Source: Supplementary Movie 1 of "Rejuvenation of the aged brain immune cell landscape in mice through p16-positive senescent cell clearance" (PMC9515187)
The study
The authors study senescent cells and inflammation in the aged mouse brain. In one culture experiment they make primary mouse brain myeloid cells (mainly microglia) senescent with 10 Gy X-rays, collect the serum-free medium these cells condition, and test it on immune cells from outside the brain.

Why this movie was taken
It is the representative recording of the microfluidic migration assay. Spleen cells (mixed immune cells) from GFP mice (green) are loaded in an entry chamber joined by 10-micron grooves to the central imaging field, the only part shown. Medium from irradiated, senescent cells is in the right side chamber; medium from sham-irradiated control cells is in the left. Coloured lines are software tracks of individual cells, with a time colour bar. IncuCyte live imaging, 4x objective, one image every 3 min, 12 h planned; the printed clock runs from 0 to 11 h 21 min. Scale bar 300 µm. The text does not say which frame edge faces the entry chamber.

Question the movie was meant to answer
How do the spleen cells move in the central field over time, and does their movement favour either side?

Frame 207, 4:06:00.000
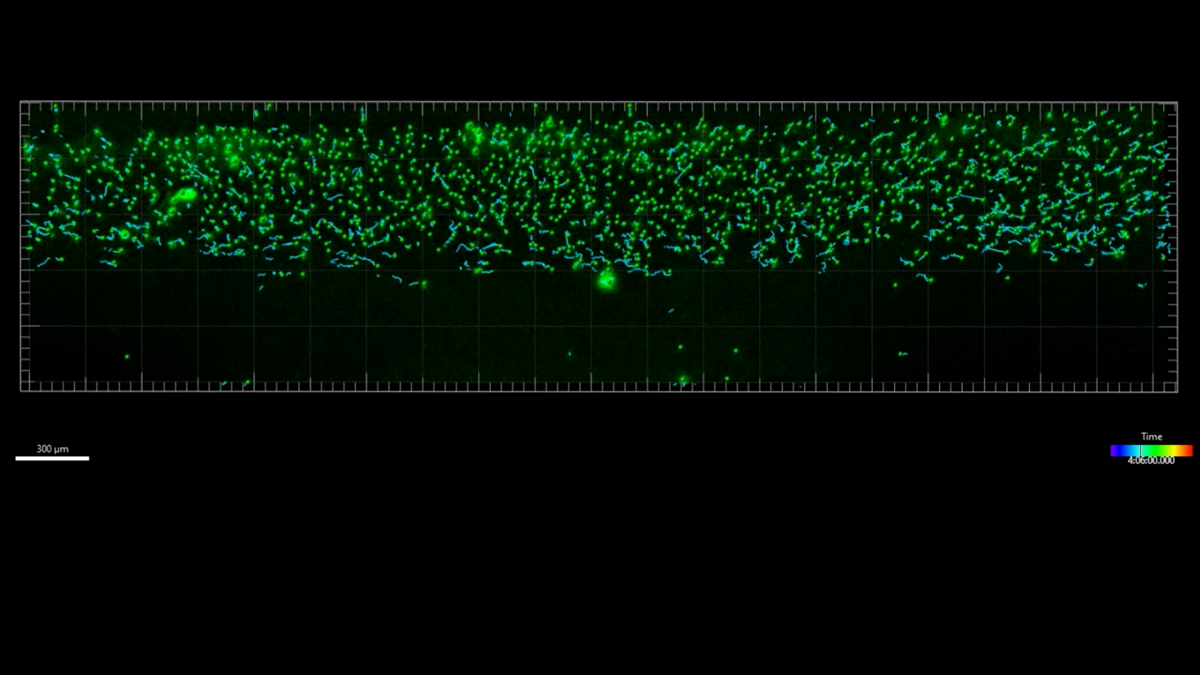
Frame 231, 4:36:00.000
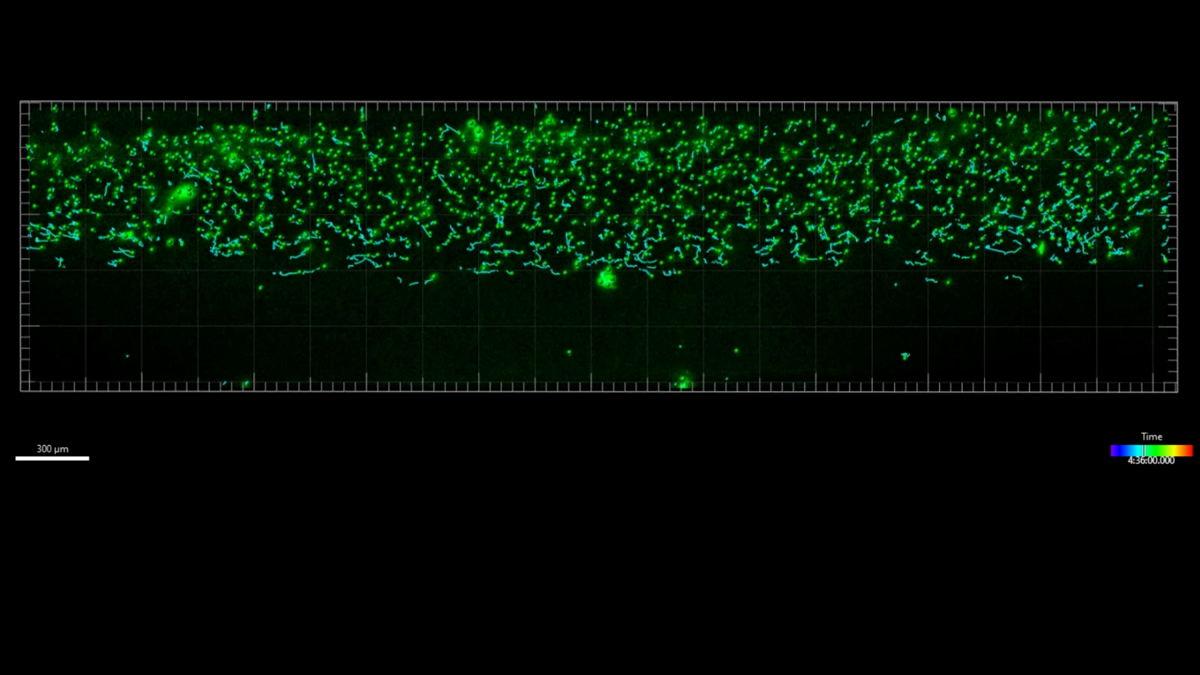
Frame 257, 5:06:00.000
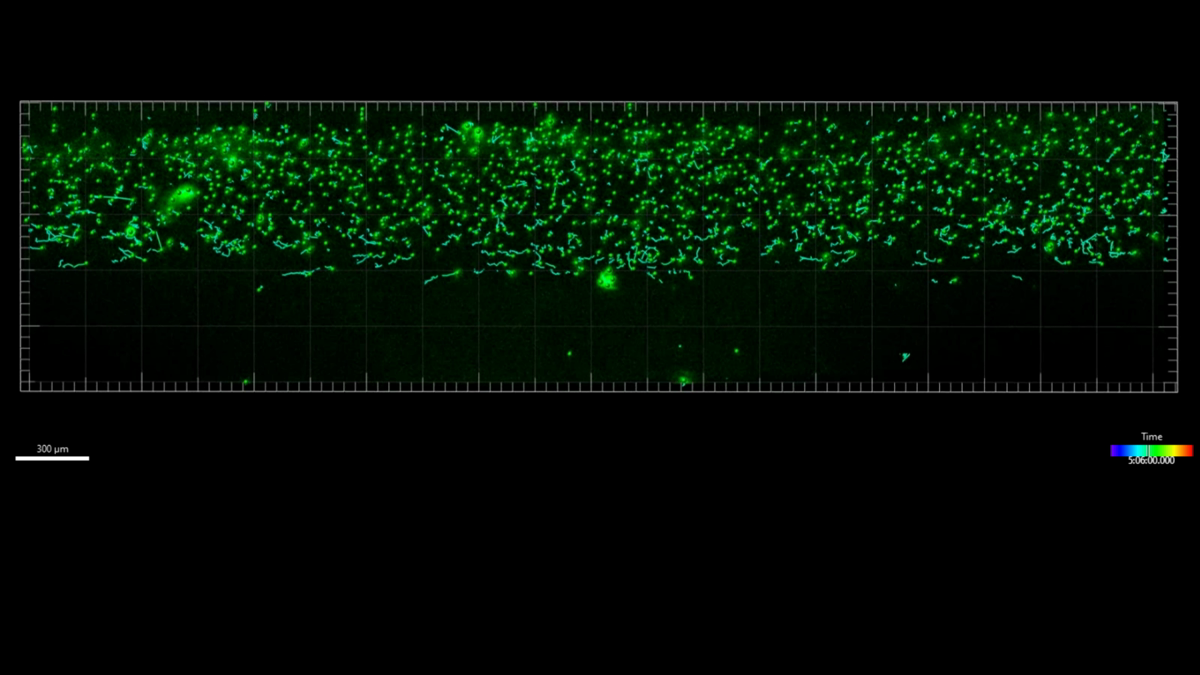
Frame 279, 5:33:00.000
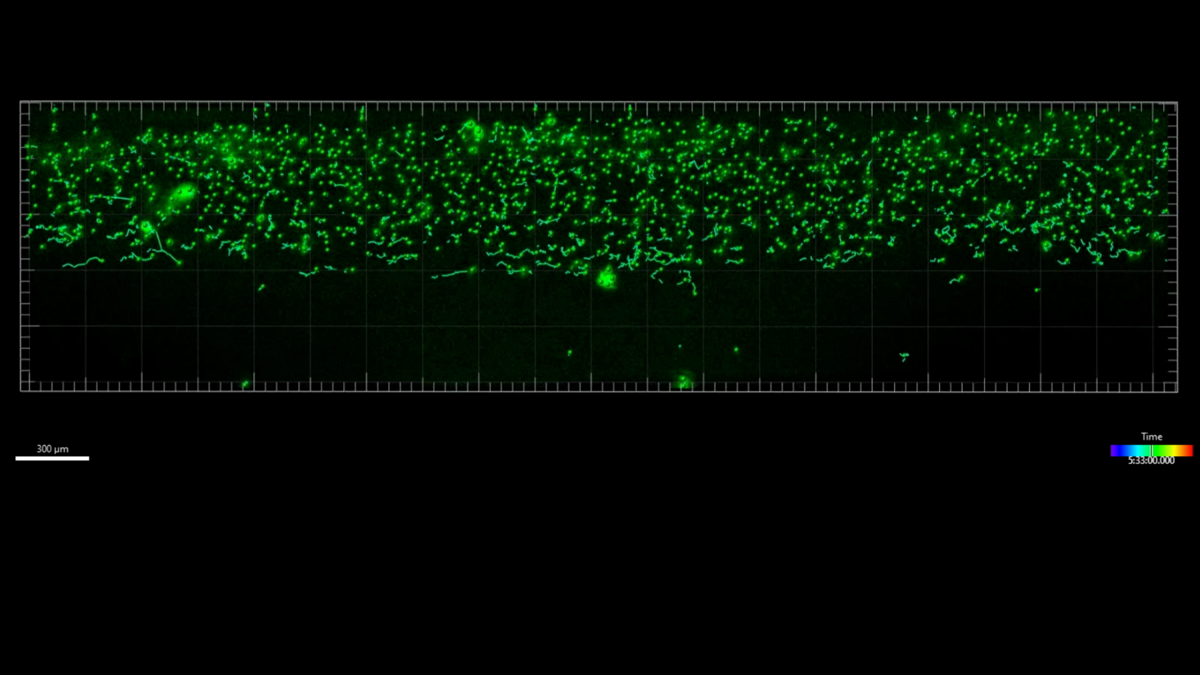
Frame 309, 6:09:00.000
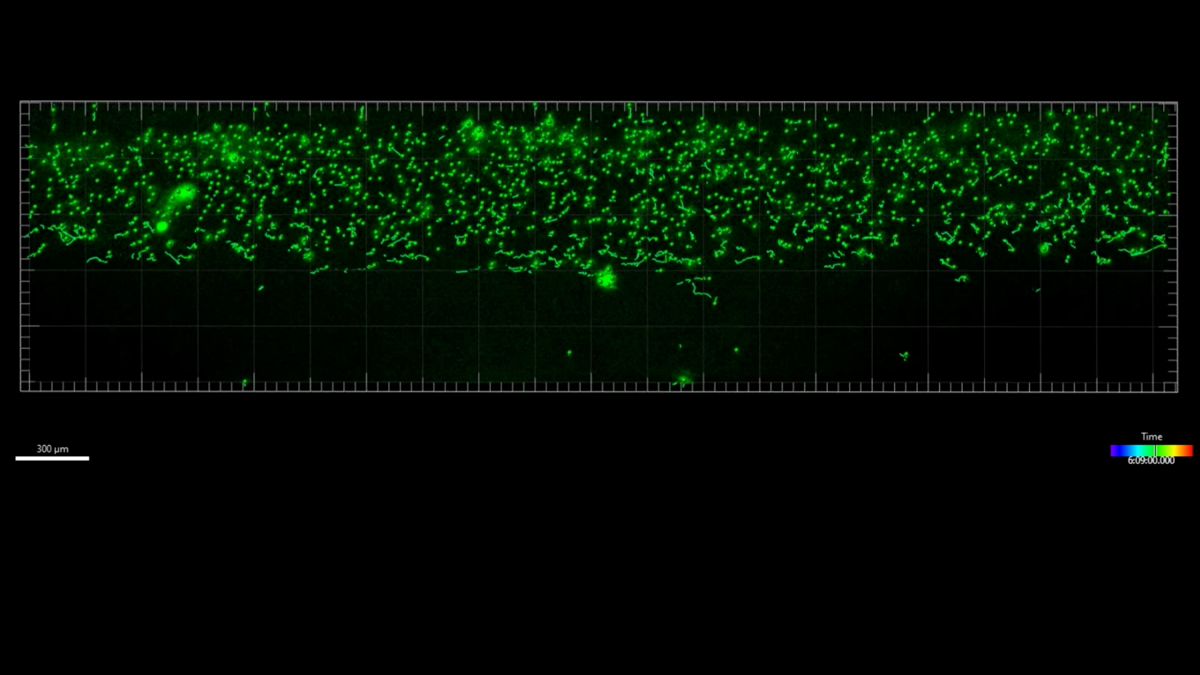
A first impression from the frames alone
One large bright body seems to travel past the clump, so the reported break-up of the clump may be a misreading. Seen: a bright round body, larger than single cells, sits well to the control side of the clump until about 3:50. It then shows up progressively farther toward the senescent side in nearly every close-up: left of the clump at 4:06 to 5:33, beside its tail at 6:09 to 7:45, and beyond it from 8:00 to 9:33. Its starting place is then empty. The clump's own lower lobe and a small body farther out hold nearly the same places from 0:00 to 11:21. This revises my notes 13 to 16 and the summary: the swinging lower lobe was probably this visitor, and the fragment left behind was there from the start. By rough eye estimate it covers about 450 µm in under 6 h, a little over 1 µm/min on average. Inference: it is a mobile cluster or an unusually large leukocyte, carrying the same directional bias as single cells but more slowly and for longer.

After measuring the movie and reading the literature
Bright cell body travels past stationary clump
In this one movie, one bright body several times brighter than a single spleen cell sits still for almost four hours, then makes a stop-and-go trip of about 450 µm toward the medium from senescent cells, passing a large clump that stays in place; what moves it is untested.

What could not be tested comes first. This is one body in one chamber, with no swapped sides, flow tracer or nuclear label. Cause, mechanism and identity are therefore inference, and the one hauling test available came out negative.

The first reader's correction of the earlier reading holds. A separate bright body starts about 310 µm to the control side of the clump, rests for almost four hours, moves 449 µm toward the senescent-medium side between 3:51 and 9:33, and then almost stops. A tracker run backward from the last frame returns to the same start. That tracker can be captured at close contact: seeded on the small outer body, it jumped to the traveller. I therefore read every 3-min image from 7:30 to 8:27, and both bodies are seen as one passes the other. The clump keeps its signal and the outer body its place.

The note's "more slowly" is not supported. Only 1 of 246 long single-cell tracks in its rows, and 6 of 53 in the outermost rows, reach its net speed, with a linker that favours slow cells. Nor is it exceptionally persistent: it went right in 19 of 22 quarter-hours, against 88% of sizeable outermost single-cell displacements.

It is over twice the radius of a single cell and roughly six times the displayed signal. At about 8:24 a smaller body appears beside it and is left behind while its own signal falls. One shed piece is the likely reading, which favours an aggregate over one large cell.

What moves it? The outer rows share its rightward direction and the inner rows hardly do. Active movement and residual flow would both give that. Against steady flow, its hourly speed does not follow outer-row drift (r=-0.35): it rested when drift was near its highest and stopped while drift went on. Its near neighbours moved little when it moved fast, although those frames were chosen for its speed. Late detachment followed by rolling remains possible. Hauling by adjacent cells found no support.

The paper reports only a population index; its Fig. 3, Supplementary Fig. 6 page, Methods and Reporting Summary do not mention aggregates. Directed lymphocyte clusters are known, as cited in PMC4930173, and cell-driven hauling is known in Dictyostelium (PMC6364505). What is left is a sound correction and a modest single case in a new setting.

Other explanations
1. Break-up of the clump: excluded, about 2%. Separate home, forward and backward tracks agree, clump signal kept.
2. Identity swap with the outer body or clump tail: about 3%. The automatic tracker can be captured (outer-body control failed), but both objects are visible through the contact at 3-min images.
3. Image drift: excluded for this motion; clump and midfield blob seeds end within 2 px of their start.
4. Residual flow or tilt carrying or rolling a loosely attached aggregate: about 25%. For: fluid push at loading; mean drift rises away from the groove wall; 11 of 11 outer movers and up to 88% of outermost 15-min displacements go right, as flow would also give. Against: hourly body speed does not follow outer-row drift (r=-0.35 over 11 h; -0.42 for the left part); drift was 0.7-0.9 µm/min in the first hours while the body rested, and 0.49 in the last hour while it was stopped; it reverses; neighbours within 40 px average 0.25 µm/min when it moves at 3.06 (those frames were selected for fast body motion, so 3.06 is inflated). Late detachment followed by rolling is not excluded.
5. Inert debris hauled by cells: about 10%; no step correlation; outline changes argue against it.
6. One large motile leukocyte: not separable, included in the 60%; probable shedding makes it less likely.

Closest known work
Nearest opened: PMC4930173, a model of cluster chemotaxis that cites lymphocyte clusters travelling in a gradient, even opposite to single cells, with transient rotations (Malet-Engra 2015, not opened). Same: leukocyte cluster moving directionally. Different: here mixed spleen cells and conditioned medium, 1 body, going the same way as single cells. Left as new: only the setting (spleen cells facing senescent-microglia medium) and the delayed start.
PMC6364505 (opened): Dictyostelium haul beads (about 4 against 5.5 µm/min unloaded) and larger objects in groups; suggested for leukocytes. Here hauling is not shown.
PMC4596573 (opened): tumour spheroids invade up a serum gradient more directionally than single cells; invasion in collagen, not displacement of a whole leukocyte body.
Search hits only, not opened: PMC2998479, PMC3064588, PMC8033042 (single-cell responses to CCR7 ligands).

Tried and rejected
- Hauling by neighbours: no positive step correlation in four distance rings; one ring slightly negative beyond its null.
- Contacts as trigger: cells at 9-16 px only 1.8 to 2.2 per frame from rest to movement.
- Flow following: hourly correlation r=-0.35; does not exclude late detachment.
- More persistent than single cells: withdrawn; 19 of 22 (86%) against 88% for outermost and 73% for its own rows, with a different displacement threshold.
- 11 of 11 rightward movers as repeats: withdrawn as replicates, sizes too mixed.
- Tracker control on the outer body failed (captured), replaced by reading consecutive images.
- Automatic large-blob tracking cut this body's track into pieces, so a seeded track was used.
- Brightening in mid-trip (13.7k to 21k) not read as growth: aperture includes clump haze and neighbours, and green track overlay shares the channel.
- Linker control: imposed 1 px shift recovered as +0.91 px.

